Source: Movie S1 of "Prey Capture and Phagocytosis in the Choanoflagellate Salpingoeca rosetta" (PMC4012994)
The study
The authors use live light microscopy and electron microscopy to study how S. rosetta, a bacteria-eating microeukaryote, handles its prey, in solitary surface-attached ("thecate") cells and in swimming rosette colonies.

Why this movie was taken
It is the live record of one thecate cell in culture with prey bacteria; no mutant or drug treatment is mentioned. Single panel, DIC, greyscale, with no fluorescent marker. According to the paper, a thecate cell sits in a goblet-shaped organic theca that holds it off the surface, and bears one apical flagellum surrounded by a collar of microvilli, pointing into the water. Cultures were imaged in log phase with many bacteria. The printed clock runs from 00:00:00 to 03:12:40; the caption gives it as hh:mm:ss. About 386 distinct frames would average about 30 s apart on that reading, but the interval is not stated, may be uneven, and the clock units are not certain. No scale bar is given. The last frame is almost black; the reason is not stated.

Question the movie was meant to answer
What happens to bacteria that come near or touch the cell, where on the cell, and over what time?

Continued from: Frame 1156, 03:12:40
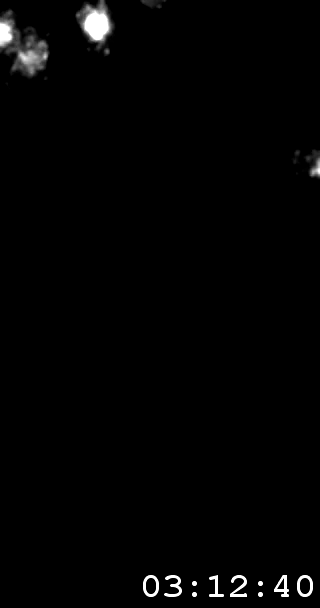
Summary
This thecate cell stands on a stalk as a filter feeder. From other work, its flagellum draws bacteria to an actin-filled microvillar collar, where they are phagocytosed (PMC10990195). Here the longest line, in the middle of the collar, is probably the flagellum, averaged over its beat, with the collar's two edges beside it. The cell repeats one stereotyped act. A bacterium-sized body appears at the collar base within 20 s, stands or hooks outward, swells, shortens into the cell and is gone. This is clearest at the shoulder facing the blurred neighbours, about ten times between 08:40 and 02:56, each lasting about 1 min 40 s to 2 min 20 s. It also occurs on the opposite, open-water side (28:20, 48:40, 02:20:20). Between meals there are quiet spells of up to about 30 minutes at that shoulder.

At 02:25:20 to 02:25:40 a second choanoflagellate arrives from the water. Until about 03:06 it docks and leaves repeatedly, mostly on the open-water side, by its basal pole and sometimes on a visible strand, and ends intact. The host probably goes on feeding meanwhile (02:48:40 to 02:51:00, 02:53:20 to 02:56:00). The dark 03:12:40 frame says nothing about the cell.

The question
The movie answers this well for the outside of the cell. Bacteria that meet only the distal collar or the flagellum mostly pass on within a step or two, and one beside the flagellum at 02:36:00 stayed about two minutes without moving to the base. Others reach the collar base, sometimes within 20 s of being seen distally (28:20 to 28:40, 54:40 to 55:00, probably 02:53:00 to 02:53:20). Those that settle there are cleared in about two minutes, if the clock is hh:mm:ss. The measured outline first grows, by up to about twofold, while height changes little, then shrinks toward the cell; none of the clear shoulder bodies is seen leaving outward. This favours phagocytosis over detachment. Egestion looks different: in the companion movie, material waits inside the collar base and leaves outward within seconds. What remains unproven is the last step, because no bacterium is followed into a food vacuole, and an empty pseudopod cannot be excluded for every event.

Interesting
1. The cell may engulf each bacterium by raising membrane along it at the collar base. Swelling before shortening, and outward hooking midway (16:00, 56:00, 01:21:40, 02:21:20, 02:54:40), suggest a pseudopod pulling and enclosing prey; tilting into focus could add to the swelling. Confidence is moderate to high for uptake, low to moderate for the mechanism. Fluorescent bacteria with membrane and actin markers, imaged every second, would test it; an Arp2/3 inhibitor would test the proposed phagocytic cup (PMC7895527).

2. The two cells may adhere reversibly through the visitor's basal pole: a beaded strand linked them at 02:38:00 and 02:53:00, and the visitor returned after swimming clear at 02:47:20. A swimmer trying to settle is a good candidate, since filopodia take part in choanoflagellate settlement (PMC7895527); handling of oversized prey or early mating contact are alternatives. Confidence is moderate for adhesion, low for function. Membrane and lectin labels, and mixed labelled strains to look for fusion, would test it.

3. The cell may pivot in its theca under load. The flagellum stood near 18 degrees early on, near 5 with the visitor pressed on the open-water side at 02:54 to 02:56, and swung the other way, to 15, with it on the opposite side at 03:05:20, then settled at 8. So the tilt is partly elastic with a lasting lean. Confidence is moderate for the tilt, low for its function and cause, because one optical plane cannot exclude rotation toward the viewer. Calibrated pushing with three-dimensional imaging would test it.

